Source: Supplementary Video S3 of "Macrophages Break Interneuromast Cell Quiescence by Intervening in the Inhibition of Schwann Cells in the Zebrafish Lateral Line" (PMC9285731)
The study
The authors remove neuromasts (the sensory organs of the lateral line) from zebrafish larvae, by cutting the tail fin or by chemical-genetic ablation, and study how the remaining lateral line cells respond and what influences that response.

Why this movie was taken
It is one of three movies covering different phases after fin amputation; this is the latest phase. The tail fin of an Et(HG7L) larva was cut at 3 days post-fertilization, removing neuromasts L6-8, and the larva was embedded in agar. No drug is mentioned. EGFP (green) marks interneuromast cells and mantle cells, more weakly some supporting cells, and also some trunk tissue, including chevron-shaped muscle segments. Single panel; the cut edge is at the bottom in the companion movies and presumably here. The legend says confocal, the main text light-sheet. The printed clock runs from 00:00:00 to 06:00:00 (read as h:min:s), 61 frames, about 6 min apart; time since amputation is not given. Scale bar 25 µm.

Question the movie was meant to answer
Do the shape and arrangement of the green lateral line cells near the cut change over these hours, and if so, how?

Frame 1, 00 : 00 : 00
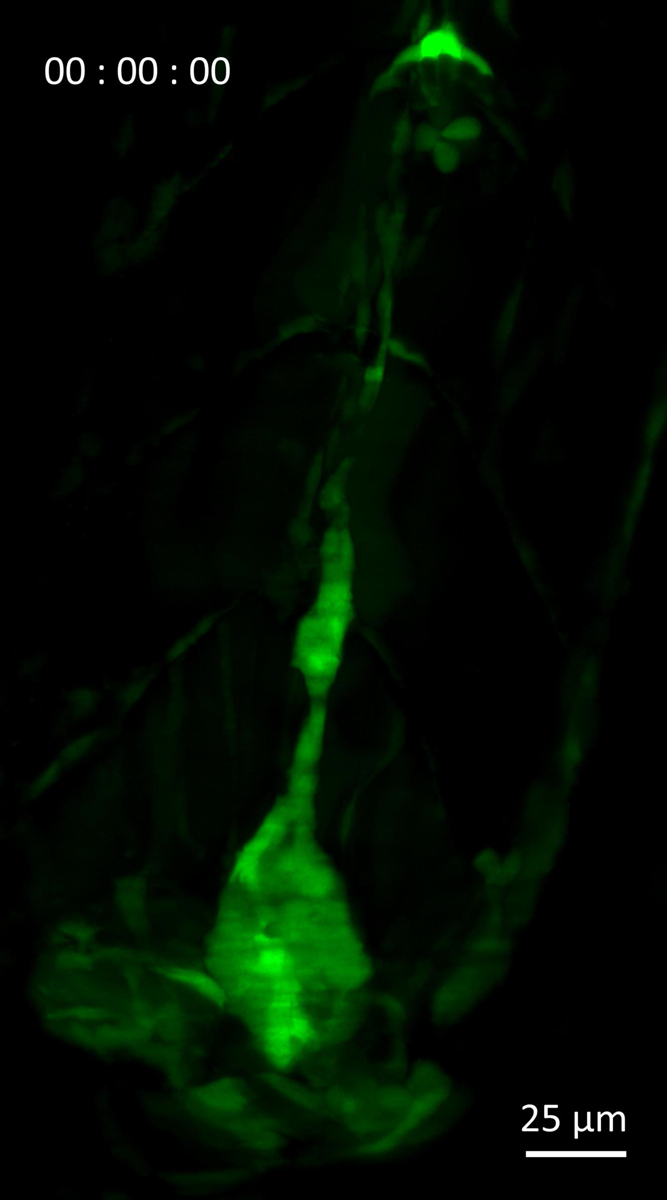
The posterior lateral line senses water flow through neuromasts, rosette-like organs in which supporting cells and an outer ring of mantle cells surround mechanosensory hair cells. Interneuromast cells form a thin chain between these organs. In other work, these cells act as latent progenitors, kept quiet partly by the nerve's Schwann cells through ErbB signalling, and can build new neuromasts when released. Amputation has removed L6-8, so the experiment asks how the surviving EGFP-marked cells reorganise near the cut.

The response is already well advanced at this first time point. The chain descends along the midline, crossing the chevron-shaped segment boundaries, and ends beside the presumed wound margin in a compact cluster about 40 µm wide and 65 µm long, tapering toward the cut. Cells have therefore accumulated at the end of the line, though one frame cannot separate migration from division. A narrow cord joins the cluster to a smaller swelling farther from the wound, perhaps a second group of gathering cells. Inside the large cluster, a small dark spot with a brighter patch beside it could mark an early rosette centre, where cells constrict their apices, but overlapping cells could look similar. The weaker signal around the stump probably comes from other EGFP-expressing tissue.

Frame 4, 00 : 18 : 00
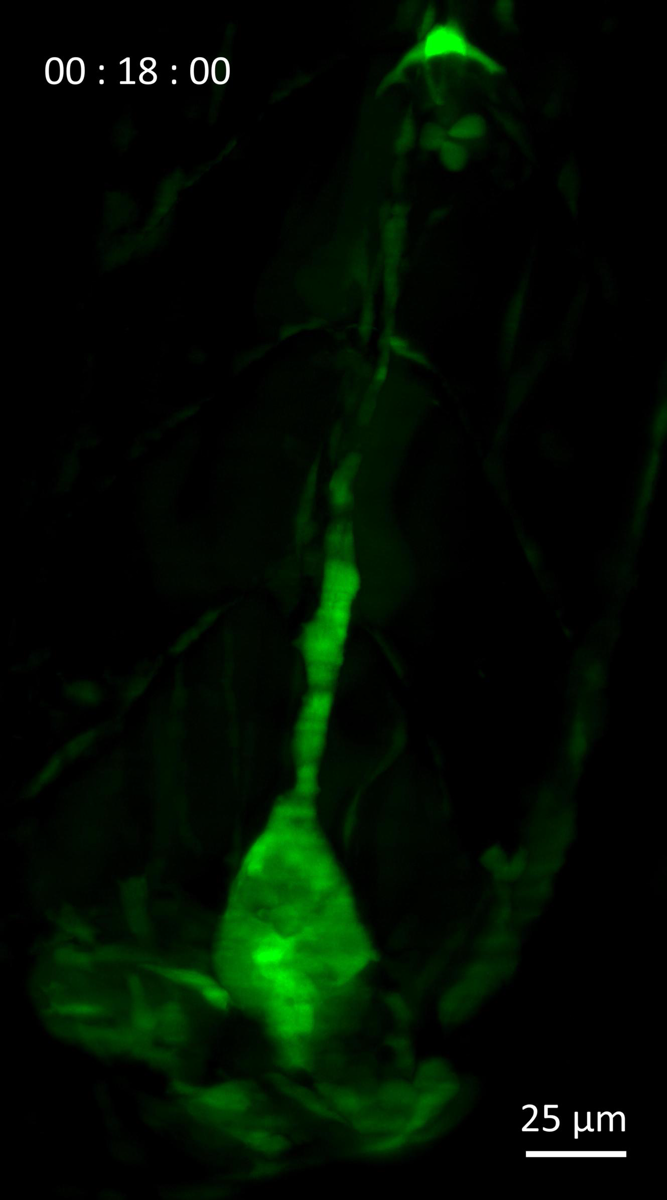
The cord is redistributing along its own length, without visibly feeding the terminal cluster. Eighteen minutes ago the cells farther from the wound bulged to about 12 µm above a thin neck about 3 µm wide. That swelling has now flattened to about 10 µm, while the neck below it has thickened to 6–7 µm and the narrowest point lies just above the cluster. Cell bodies probably slid or spread into the neck, though cells changing shape in place could look similar. The cord's share of the EGFP signal does not fall over this interval, so net delivery into the cluster is unsupported, and no division is evident. The smoothing weakens my earlier idea that the swelling was a separate gathering group.

The cluster keeps nearly its overall size. Its two strands at the entry have merged into a smooth shoulder, and one flank has sharpened into a small point, perhaps a protrusion. The tip nearest the cut has dimmed and blunted, through cells pulling back or leaving focus. The dark spot has changed outline beside a persistent bright patch, so a stable rosette centre remains unproven.

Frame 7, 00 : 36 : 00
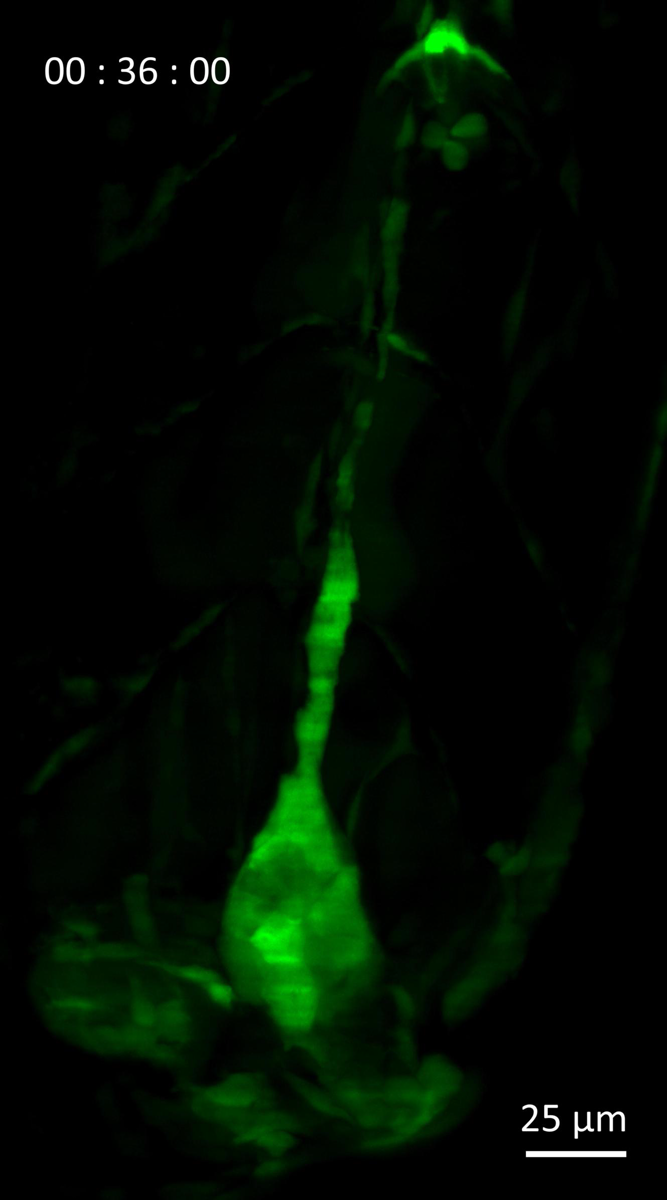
The cluster is becoming more compact and rounded, as expected if its cells are strengthening contacts with one another and pulling in their edges. The pointed flank has withdrawn into a smooth curve, so any protrusion there was short-lived. The tip facing the wound has drawn back steadily by about 8 µm, while the shoulder has moved a few micrometres up the cord. Surrounding stump tissue shifts by less than 1 µm, so this is not whole-fish drift, although the fading tip could partly be leaving focus.

The cord's thick part flattens as its lower part holds, and a side bulge came and went. Its cells may be shuffling or stretching in both directions, with no net delivery into the cluster.

Within the cluster, a rounded dim area is clearer beside the persistent bright patch, at about half the brightness of its borders. Weakly expressing supporting-type cells ringed by brighter neighbours could produce this, but a rosette is still unproven. No division is evident.

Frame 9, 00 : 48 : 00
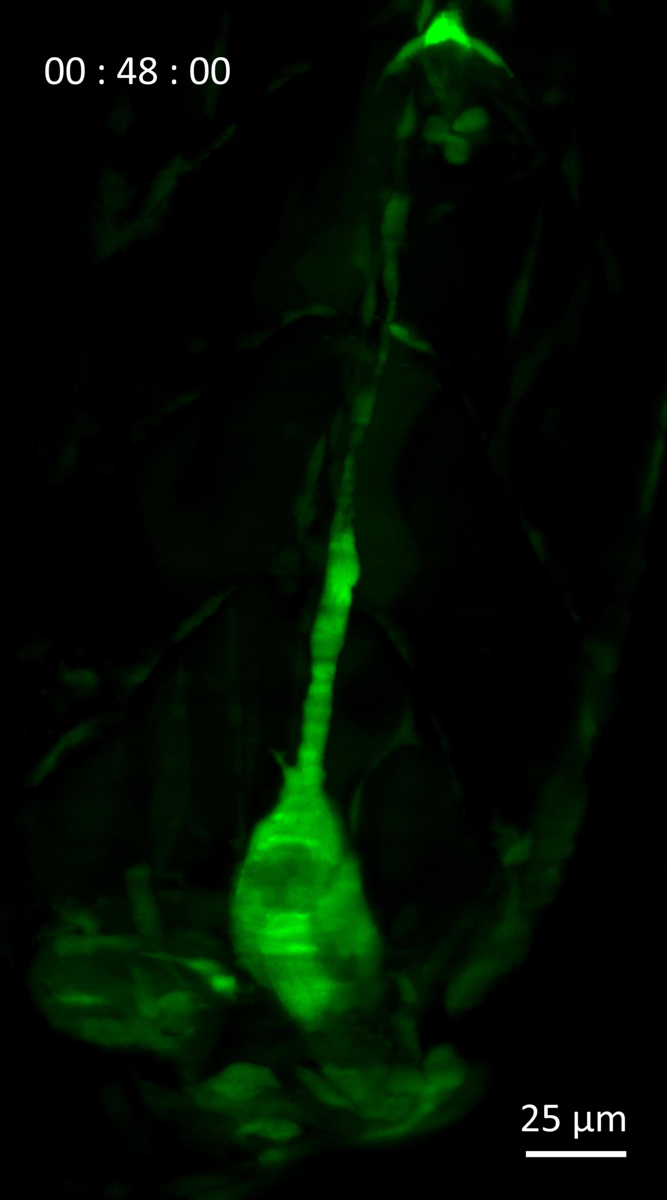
The terminal cluster is settling into a core-and-rim arrangement, while a cell at its neck probes the surrounding tissue. The dim area has become a cleaner oval, roughly 15 µm across, and a brighter arc now borders its headward side. Weakly expressing supporting-type cells gathering inside more strongly labelled, mantle-like neighbours would look like this. A few large, dim cells lying over the others would too, and the horizontal banding makes fine boundaries unreliable, so a rosette remains unproven.

At the shoulder where the cord enters, a cell has extended a thin, branching process over the last two time points, pointing away from the wound. It is probably a filopodium sensing the substrate, since no cell body has followed it.

The wound-facing tip has nearly stopped retracting, so compaction is slowing there. The lower cord has become straighter and more even, and the thin chain farther headward now looks more continuous, perhaps because cells are stretching along the line. There is still no clear delivery of cells into the cluster and no evident division.

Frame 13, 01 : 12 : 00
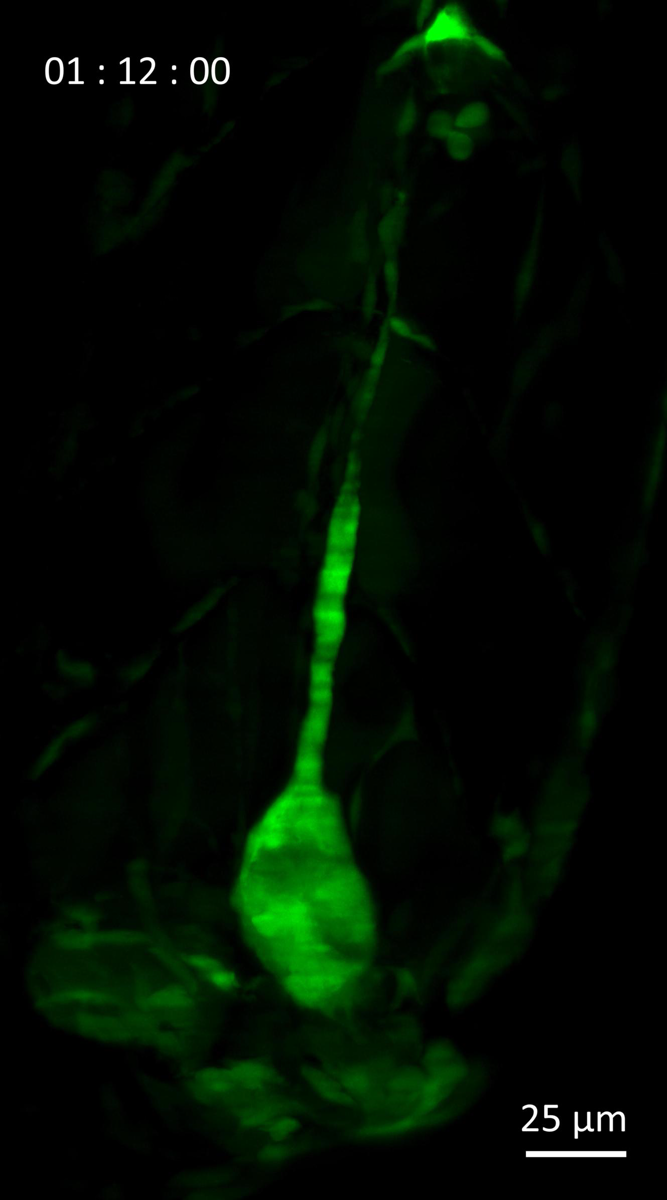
The cluster is separating more sharply from its cord and rounding into an organ-like mass. The shoulder that sloped into the cord has pulled down, leaving an abrupt neck, while the wound-facing end has drawn up and broadened. The cluster has therefore shortened by about 4–5 µm, which the stump's shared drift of about 1 µm cannot explain, probably because its cells are tightening adhesion and cortical tension. The branching process at the shoulder withdrew early in the interval with no cell body following, so it was transient probing.

The dim core persists, still about half as bright as the cells on its headward and wound-facing sides. Its headward border has changed from a clean arc into a broader, irregular band, so cells there are still rearranging or shifting in depth, but the core-and-rim arrangement itself holds. On the opposite flank nearer the wound, a diffuse edge has become a distinct border around a second dim patch. No single rosette centre has been established.

The cord's thick part now reaches about 6 µm farther headward relative to the tissue, while the cord's total signal is unchanged. This suggests cells stretching along the line, not delivery into the cluster. No division is evident.

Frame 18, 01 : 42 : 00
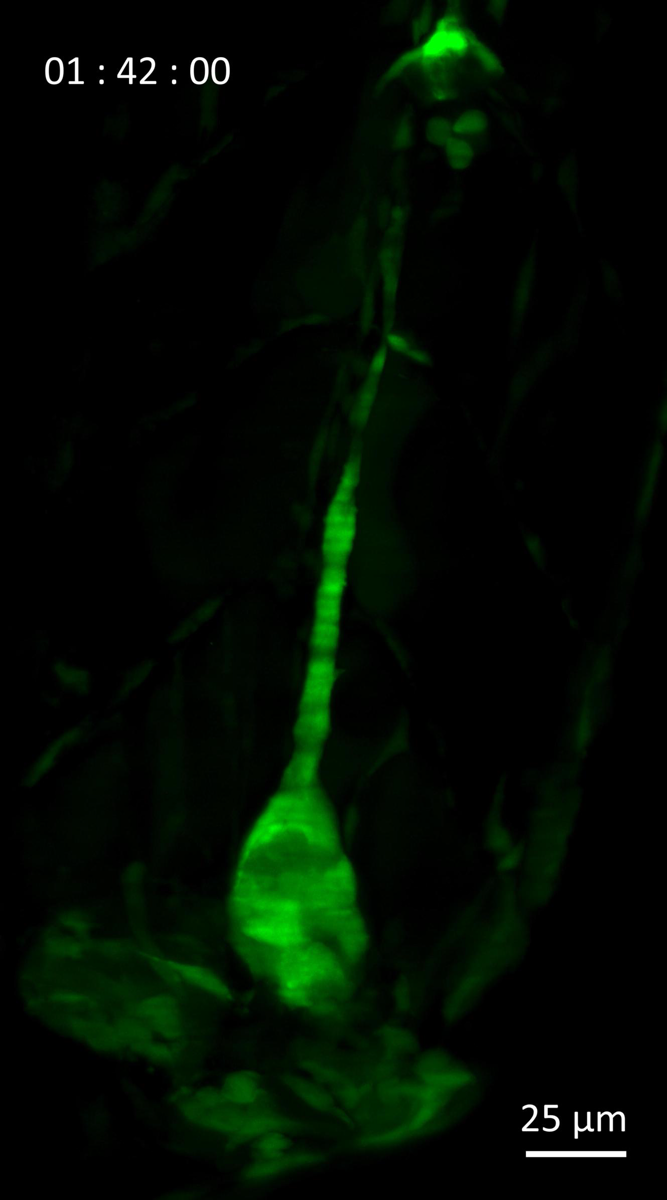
The cluster's core-and-rim arrangement is becoming more regular. Over the last three to four time points, the dim core has rounded into a broad dome about 20 µm across, capped headward by a smooth bright arc and edged by a thin bright line along one flank. Weakly expressing supporting-type cells among brighter, mantle-like cells would fit, as in a forming neuromast. The rim remains open toward the wound, however, and dim cells overlying brighter ones remain possible.

Nearer the wound, the second dim patch has deepened into an oblique cleft. It sets off a narrow terminal lobe from the flank, so cells there are probably changing contacts or depth; whether they are separating is unclear.

The neck has dimmed and thinned just above the cluster, while the cord's headward end has rounded and then tapered. This still looks like shape change, with no evident cell entry or division. The whole stump slid 2–4 µm tailward, yet the cluster's wound-facing end stayed nearly in place, so relative to its surroundings it is still drawing back slightly. The same drift prevents reading small shifts of the thin chain as migration.

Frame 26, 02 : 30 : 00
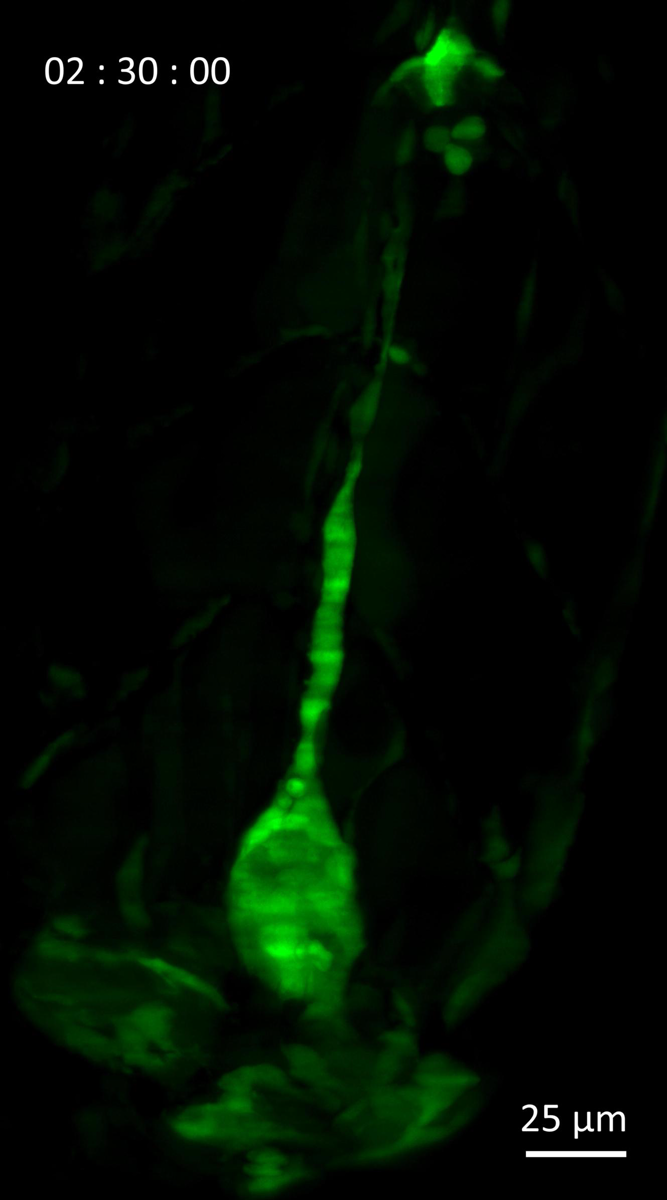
The cluster is consolidating internally while its connection to the cord is reworked. The dim dome has persisted and narrowed into an oval with brighter borders headward and on both flanks. This longevity strengthens the core-and-rim reading, though apical constriction and a true rosette centre remain unproven. The cleft near the wound has lasted through the interval, blurring briefly around 02:20 and shortening into a rounder pocket as the terminal lobe drew back against the main mass. Cells there are still changing contacts or depth, with no sign of full separation.

Small bodies came and went at several sites. The terminal lobe turned grainy with bright specks around 01:48, a rounded body a few micrometres across sat at the cluster's lower flank at 02:12, and knobbly bodies appeared beside the cleft at 02:30. At the neck, the shoulder first stretched headward into a cone, moving the narrowest point about 10 µm up the cord, and bodies roughly 3 µm across then appeared there within one time point. All are too small for mitotic cells and could be blebs, a retracting process breaking up, or fragments of dying cells.

Farther headward, a cell body has filled out into a spindle in the thin chain just below the segment boundary, separated from the thick cord by a slender link. Whether it will join is unclear; no division is evident.

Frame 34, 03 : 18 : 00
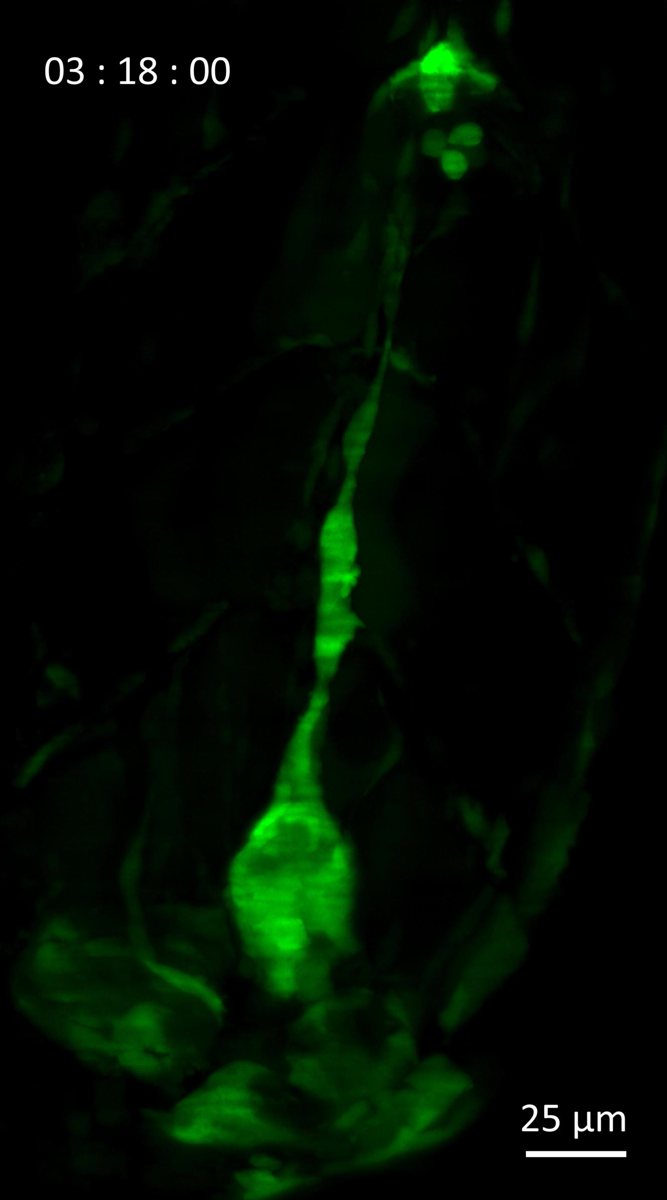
The cord is partitioning into two cell groups joined by a fine link. Its lower part thinned first. By about 02:54 it had pinched just below the thick segment, moving the narrowest point roughly 20 µm headward from its earlier position beside the cluster. The cells below the pinch now form a dimmer cone continuous with the cluster, while those above have shortened into a fuller spindle about 40 µm long, with small side projections late in the interval. Cells probably pulled in opposite directions as each group strengthened its own contacts. This partly revives the second-group idea I had dropped, but entry of cone cells into the cluster is unproven.

The small round bodies at the neck vanished within one time point, favouring transient blebs or fragments. Pits and specks roughened one flank of the cluster at about 02:54, just as briefly.

In the cluster, the dim area has resolved into a rounder spot, about 10 µm across, beneath a sharp headward arc, with a dim band below. This could be a tightening centre, but no apices are resolved. Nearer the wound, the dim pocket persists and now lies close to the flank, so contacts there remain unsettled. No division is evident.

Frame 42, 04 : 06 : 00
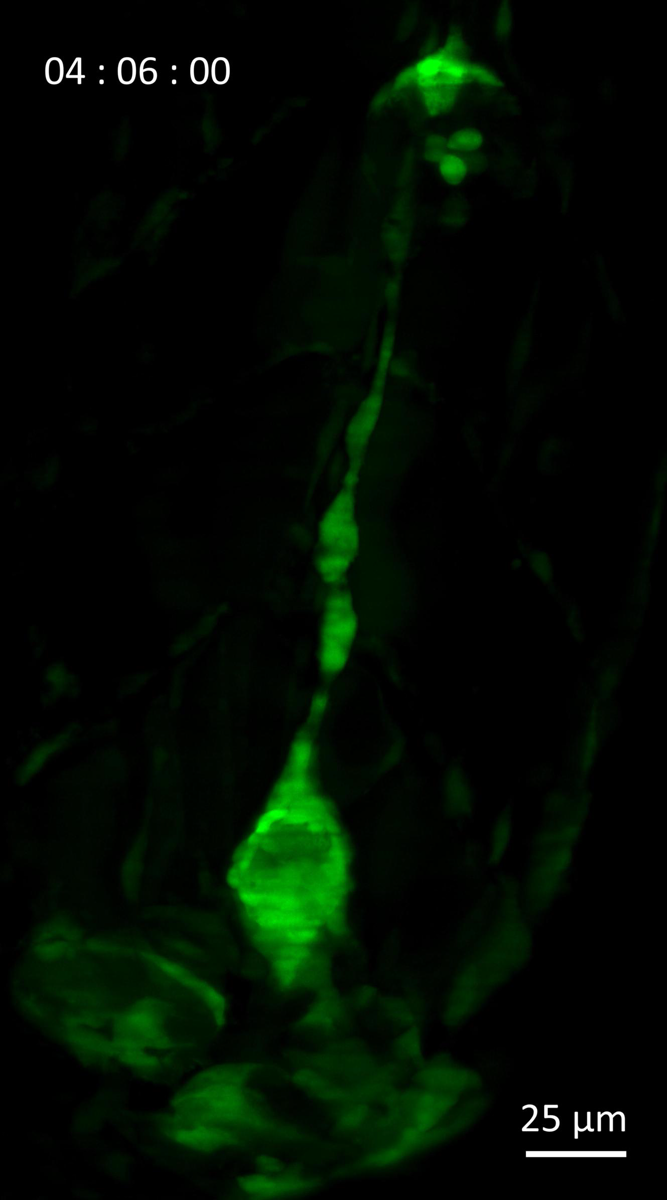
The cord is breaking into smaller cell units while the cone draws back toward the cluster. The thick spindle narrowed at its middle by 03:24, and from 03:36 a lasting waist divided it into two bodies, each about 20 µm long. Neighbouring cells probably reduced their contact there. No rounding preceded the split, which argues against mitosis, though without nuclei division cannot be excluded. This also qualifies my single second-group reading.

Between this pair and the cluster, the link stretched to about 15 µm and thinned, with a small bead along it by 04:00. The cone's apex retreated as its base stayed broad, so its cells are probably being pulled toward the cluster; actual entry remains unproven.

In the cluster, the round spot did not tighten as I suggested. It merged with the dim band into an area about 20 µm wide beneath a sharper headward arc. The core-and-rim pattern therefore persists, but a constricting centre is less convincing. Nearer the wound, the pocket became an open notch beside a pointed flap of the flank, then shallowed by 04:06 as the lobe became a tapered tip.

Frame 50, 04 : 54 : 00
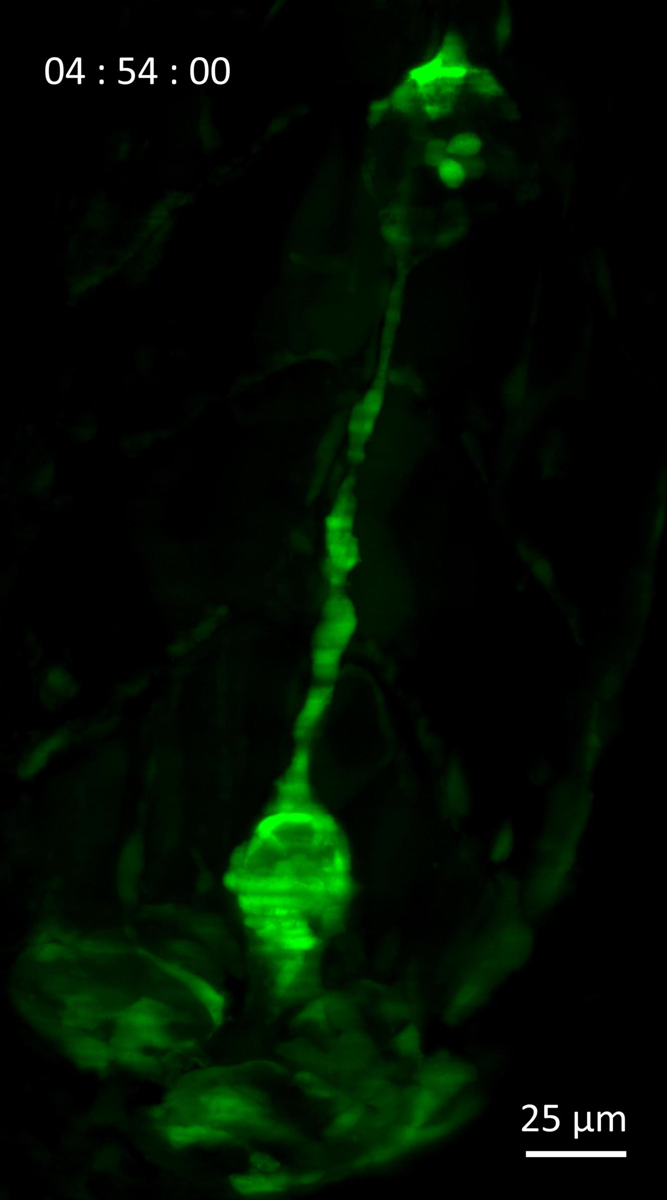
The cord is re-forming its continuity, while the cluster's headward end rounds off. The stretched link has filled out into a spindle-shaped body: by 04:24 its bead had lengthened and thickened, and by 04:54 it nearly joined the lower cell of the pair above. A cell body probably slid or spread into the gap, so the break-up I described was partly reversible shape change. The pair's waist persists, though the upper cell's outline is now irregular. The cone has narrowed, leaving a distinct neck, which fits its cells joining the cluster, though entry remains unproven.

Within the cluster, the headward arc has become a smooth, bright cap over a dim area about 18 µm across, and a bright wedge projects inward from 04:48. The surviving neuromast farther headward shows a mantle-like cap around a dim interior containing round cells, so the resemblance is growing. However, that neuromast's tailward rim also became visible during this interval, so a focus shift may contribute. A small dark pocket, roughly 4 µm wide, opened on the flank nearer the wound. No division is evident.

